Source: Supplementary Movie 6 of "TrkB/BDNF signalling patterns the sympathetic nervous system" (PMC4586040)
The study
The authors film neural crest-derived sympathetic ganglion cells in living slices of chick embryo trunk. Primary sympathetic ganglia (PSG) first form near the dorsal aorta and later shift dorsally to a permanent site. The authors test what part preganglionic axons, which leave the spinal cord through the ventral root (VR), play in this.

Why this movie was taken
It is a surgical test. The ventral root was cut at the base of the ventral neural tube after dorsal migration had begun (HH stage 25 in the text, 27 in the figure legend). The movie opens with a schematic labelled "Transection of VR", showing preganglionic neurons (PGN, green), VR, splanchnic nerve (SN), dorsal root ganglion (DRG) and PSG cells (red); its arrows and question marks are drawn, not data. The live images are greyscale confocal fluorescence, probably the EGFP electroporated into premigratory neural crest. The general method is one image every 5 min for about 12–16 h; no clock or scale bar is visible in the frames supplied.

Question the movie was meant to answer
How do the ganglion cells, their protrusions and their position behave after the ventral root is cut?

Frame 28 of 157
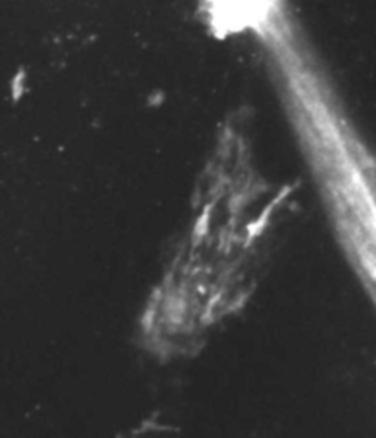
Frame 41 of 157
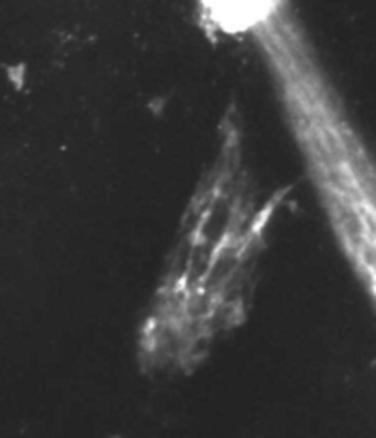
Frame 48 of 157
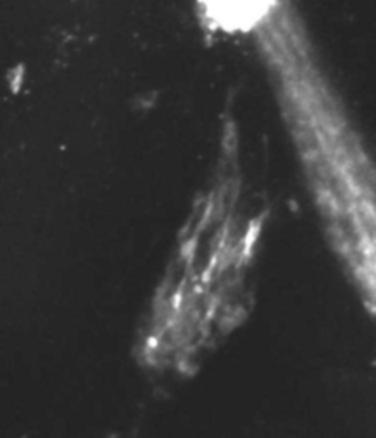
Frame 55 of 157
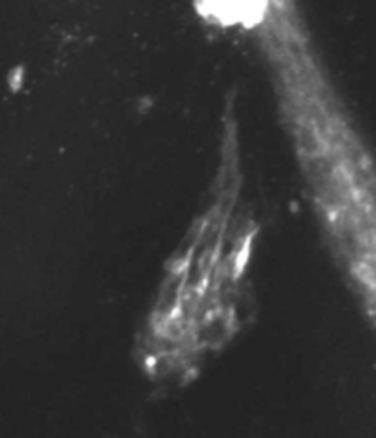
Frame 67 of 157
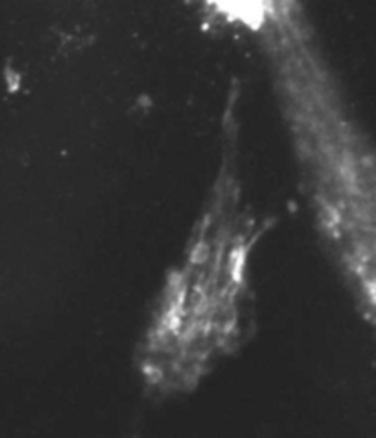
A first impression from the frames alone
The one strong bout of ventral soma movement overlaps in time with the nerve losing its streaks. Seen: somata slide ventrally mainly in frames 34-61, then nearly stop. The nerve changes from streaked to granular and dimmer over about frames 41-67, then changes little in frames 67-87. The two transitions start and end within roughly an hour of each other, on the 5-min assumption. Inference: ganglion cells may respond to the delayed failure of severed distal axons rather than to the cut itself, for example by losing axonal adhesion or a released factor. A shared focus shift or slice relaxation could also produce both.

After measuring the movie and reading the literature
Cut nerve breaks down as ganglion cells slide
In one chick slice with a cut ventral root, sympathetic ganglion cells slid away from the nerve fastest in the same few hours in which the labelled nerve lost its streaks and dimmed, but the cells began to slide before the streaks went, and whether one change causes the other is untested.

What cannot be tested comes first. This is one ganglion beside one nerve in one slice; no other movie opened shows a transection with a labelled distal nerve. Cause is therefore open.

After the cut, the ganglion slides ventrally while the streaked nerve turns dim and granular. The overlap in time is real. Nerve streak coherence falls between about frames 45 and 58 (midpoint 51.8) and brightness has its midpoint at 48.7; the ganglion's median position crosses its midpoint at 52.0. Dense flow peaks at 1.1-1.4 px/frame in frames 43-57. In frames 45-55, 9 of 11 reliably tracked features move ventrally, by a median of 15 px, and none dorsally.

It is not a simple focus or drift artefact: a spot in the ganglion stays put while bodies pass it, sharpness holds, and over frames 35-65 the nerve loses 35% of its signal while the ganglion loses 3%.

Several measurements go against the first wording. Movement is 10% complete at frame 28, about 17 frames before streak loss, and ends later; 8 of 12 features already move ventrally in frames 30-40. A slower ventral bout returns at about frames 123-150, when everything fades. Nerve granularity keeps rising long after frame 67.

Is nerve breakdown required for ventral movement? One control suggests not, but it is weak. In the BDNF-block movie the uncut nerve keeps its streaks, and in frames 43-67 the ganglion moves ventrally relative to it in four of five samples. Before frame 43 the nerve drifts as fast as the ganglion, so I discard that part.

The simplest account is that one operation starts two delayed processes: loss of attraction moves the cells, as the authors propose, and the nerve breaks down after its own lag. A contribution of nerve collapse to the fast phase remains possible, though r = 0.89 between dimming and speed means little for two single humps. Because EGFP was put into premigratory crest, the streaks may be sensory axons or Schwann-lineage cells; this is inference. The bright mass at the top also shrinks, so wider decline is a serious rival.

The paper reports stalling and ventral movement, and its Fig. 3b-c stills show the nerve at both ends of the process without describing its breakdown; Figs 2 and 5 and Supplementary Fig. 1 do not show it. Delayed fragmentation of cut axons is known, as is the need for motor nerves. What remains new is the timing, in one slice.

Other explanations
1. Nerve failure itself speeds the slide (first reader's idea), about 20%. For: peak soma speed at frame 50 lies within the coherence drop (45-58); r 0.89 with dimming; 9/11 features slide, median 15 px, in frames 45-55. Against: 4/5 and 8/12 features already move ventrally in 25-35 and 30-40, before streak loss; Movie 10 frames 43-67 show relative ventral movement beside a streaked nerve. The label was put in premigratory crest, so streaks may be sensory axons or Schwann-lineage cells rather than severed preganglionic axons (inference).
2. General decline of the slice or DRG side, about 23%. For: the bright body at the top falls from 1,509 near-saturated pixels at frame 45 to 282 at frame 85 and breaks into granules; later everything fades. Against: ganglion signal is nearly flat to frame 65 and its cells stay extended to about frame 90.
3. Focus shift, drift or recoil, about 7%. For: nerve edge shifts about 4 px toward the ganglion by frame 53 and back; nerve flow reaches 0.63 px/frame in frames 43-47. Against: fixed spot, stable sharpness, no background drift.

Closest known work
PMC4586040 (source; opened): same slice; stalling and ventral movement reported; no nerve break-up or time course.
PMC3780720 (nearest for the nerve; opened): severed zebrafish lateral-line axons wait about 3 h, then fragment, distal first, synchronously or in jumps. Same: delay then rapid break-up. Differs: fish, single axons, no ganglion movement.
PMC11329663 (nearest for the ganglion; opened): genetic motor-nerve ablation in mouse misplaces sympathoblasts and fragments the chain. Differs: chronic loss in fixed tissue, no timing of nerve failure against cell movement.
PMC1805739 (not opened; abstract start): chick sympathoblasts transiently express TrkB.
Left as new: only the measured time relation in one slice. Seven searches found no paper timing the two together.

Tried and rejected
Global defocus, drift and display change: rejected for the main bout. Proximal-to-distal wave: not resolved. 'Start and end together': rejected. Correlation as proof: rejected. Movie 10's whole 70-frame ventral flow, used in my first draft, was cut to frames 43-67 after a drift check. Movie 8's centroid shift, also used at first, is withdrawn: drift was not checked and annotation or saturated pixels may lie within the region (353-923 pixels above 250). Movies 4, 5 and 7 could not test nerve texture. Early tracks that merged or jumped were replaced by forward-backward consistent ones, which discard 1-12 seeds per window and may favour slow features.

